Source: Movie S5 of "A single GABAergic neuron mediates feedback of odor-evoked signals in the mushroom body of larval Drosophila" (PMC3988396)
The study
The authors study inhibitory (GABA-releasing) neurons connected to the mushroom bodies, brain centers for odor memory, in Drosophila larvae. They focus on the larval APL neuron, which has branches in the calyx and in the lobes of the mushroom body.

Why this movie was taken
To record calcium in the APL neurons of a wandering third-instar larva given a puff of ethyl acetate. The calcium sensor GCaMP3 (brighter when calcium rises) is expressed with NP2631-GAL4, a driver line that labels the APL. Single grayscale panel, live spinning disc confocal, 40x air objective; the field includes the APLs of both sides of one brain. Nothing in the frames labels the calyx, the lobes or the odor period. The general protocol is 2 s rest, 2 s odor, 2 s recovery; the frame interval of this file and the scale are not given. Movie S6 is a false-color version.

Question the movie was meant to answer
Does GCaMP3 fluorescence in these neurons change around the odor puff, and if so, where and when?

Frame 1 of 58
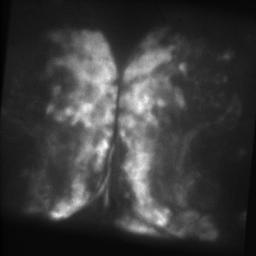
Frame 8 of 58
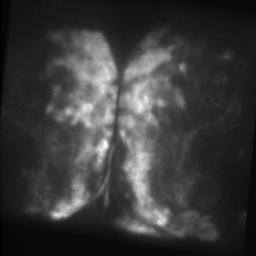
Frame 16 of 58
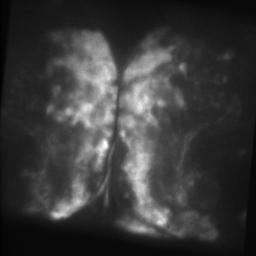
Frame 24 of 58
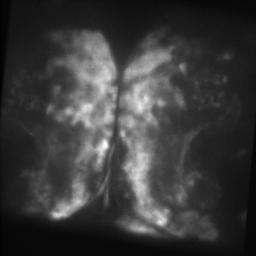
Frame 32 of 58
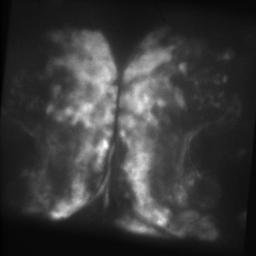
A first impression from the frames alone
Calcium rise sits earlier in the file than an even three-part protocol predicts. Seen in frames: the rise begins near frame 14 of 58, about a quarter of the way through, and fading is under way by about frames 28 to 32. Inference: if the file covered the stated protocol evenly, odor would start near frame 20 and end near frame 39, so the rise would precede the puff and be nearly complete as it opened. More likely the file was trimmed, the frame rate differed or the timing was not the general protocol. Otherwise a spontaneous event or an airflow or valve cue could have excited the APLs. This bears directly on whether ethyl acetate is the cause.

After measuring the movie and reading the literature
Early-looking calcium rise is a time-axis misreading
The calcium rise does start a quarter of the way through the file, but the clip most likely covers about 12 seconds rather than 6, which would put the rise about 0.7 seconds after the odor valve opens and not before it.

No timestamps or valve trace come with this movie, so its clock can only be inferred. The larval APL is a large inhibitory neuron that listens to the mushroom body lobes and releases GABA in the calyx. If its calcium rose before the odor arrived, the claim that ethyl acetate drives it would be in doubt. The first reader saw the rise at frame 14 of 58 and expected it near frame 20.

The frame numbers are right. In 5 of 5 responding regions calcium rises from frame 14-15, peaks near 21-23 at 17-23% above baseline and is back by 42-44, while neighboring tissue only bleaches.

The expectation of frame 20 is what fails. Onset is at file frame 14 in 3 of 3 grayscale recordings, S5, S7 and S9, from two larvae, although the files have 58, 35 and 35 frames. Onset follows the start of acquisition, not a fraction of the file. Clips were also cut freely: the false-color S8 has 55 frames against 35 in S7. In 3 of 3 recordings the noise shows a three-frame moving average, clearly in S7 and S9 and weakly in S5, so 58 frames imply 60 raw frames. A later paper that cites this one for its dF/F method states 5 frames per second, 60 frames over 12 s, odor for 2 s from 2 s, and three-point averaging leaving 58 frames.

If that clock applies, the lobes begin to rise at 2.7-2.8 s, about 0.7-0.8 s after the valve command, and nothing precedes the puff. I give this 88%. Against it: the 2014 Methods name only 2 s of recovery and no frame rate; 60 frames at 10 Hz would also make 6 s; S7 seems cut by one frame at its start; and response widths differ between movies.

Cause is untested. Odor and the air pulse that carries it are both trigger-locked, and no blank-air movie exists. Figure 4 has only stills. Figure 5 shows that the response needs Kenyon cell output but has no time axis or air control. Adult mushroom body neurons do respond to airflow.

A side result: the calyx branch lags the lobes by about one frame in 2 of 2 hemispheres of one brain, beyond the 0.23-0.40 frame split-half spread. The authors could not distinguish a difference. It needs more brains. The finding as given is an artefact of the assumed time axis.

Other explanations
True 6 s file at 10 Hz, with the valve opened earlier than stated: about 5%. Sixty raw frames at 10 Hz also make 6 s, so frame count alone cannot exclude it. Needs the same early valve in 3 of 3 recordings and goes against the published 5 frames/s.
Another frame rate with trimming: about 5%. One-frame trimming between S7 and S8 shows clips were edited.
Spontaneous event: about 2%. Against: same onset frame in 3 of 3 recordings; chance of agreement within one frame is about 0.003 if onsets were uniform over each file, a generous null because authors choose clips that show a response and two recordings share a larva.
Valve or airflow cue instead of odor: a separate question of cause, NOT excluded and not testable here; it would be trigger-locked too. Adult MB neurons respond to airflow (PMC2603598).
Drift, focus, lamp, bleaching: rejected; control tissue shows no rise.

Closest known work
PMC10225628 (opened): nearest. Same group's EA protocol; 60 frames in 12 s smoothed to 58. Differs: MBON-a1/a2 and KCs, 561 nm laser for jRCaMP1b, 2023. It accounts for the timing; nothing biological is left as new in the given finding.
PMC3988396 (source, opened): same response, no time axis.
PMC2603598 (opened): airflow responses in adult MB neurons; not APL, not larva.
PMC7541083 (opened): adult APL activity is spatially local; KC stimulation in the calyx activates APL in both calyx and lobe. No lobe-calyx odor-onset lag in the passages read.
PMC8741211: seen in search only.

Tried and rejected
Splice or repeated frames: none. Drift or lamp: no rise in controls. Matching S6 to S5 pixel by pixel was too flat to fix an offset; trace correlation puts S6 frame 1 near S5 frame 6. Frame rate from GCaMP3 kinetics was not attempted, as response widths differ between movies. Linear detrending of the late decay was unstable, and a check stopped with an error on the neurite under that option; S7/S9 ramp fits were redone in a check (raw onset 15.0-15.8). Two- and four-frame averaging rejected.

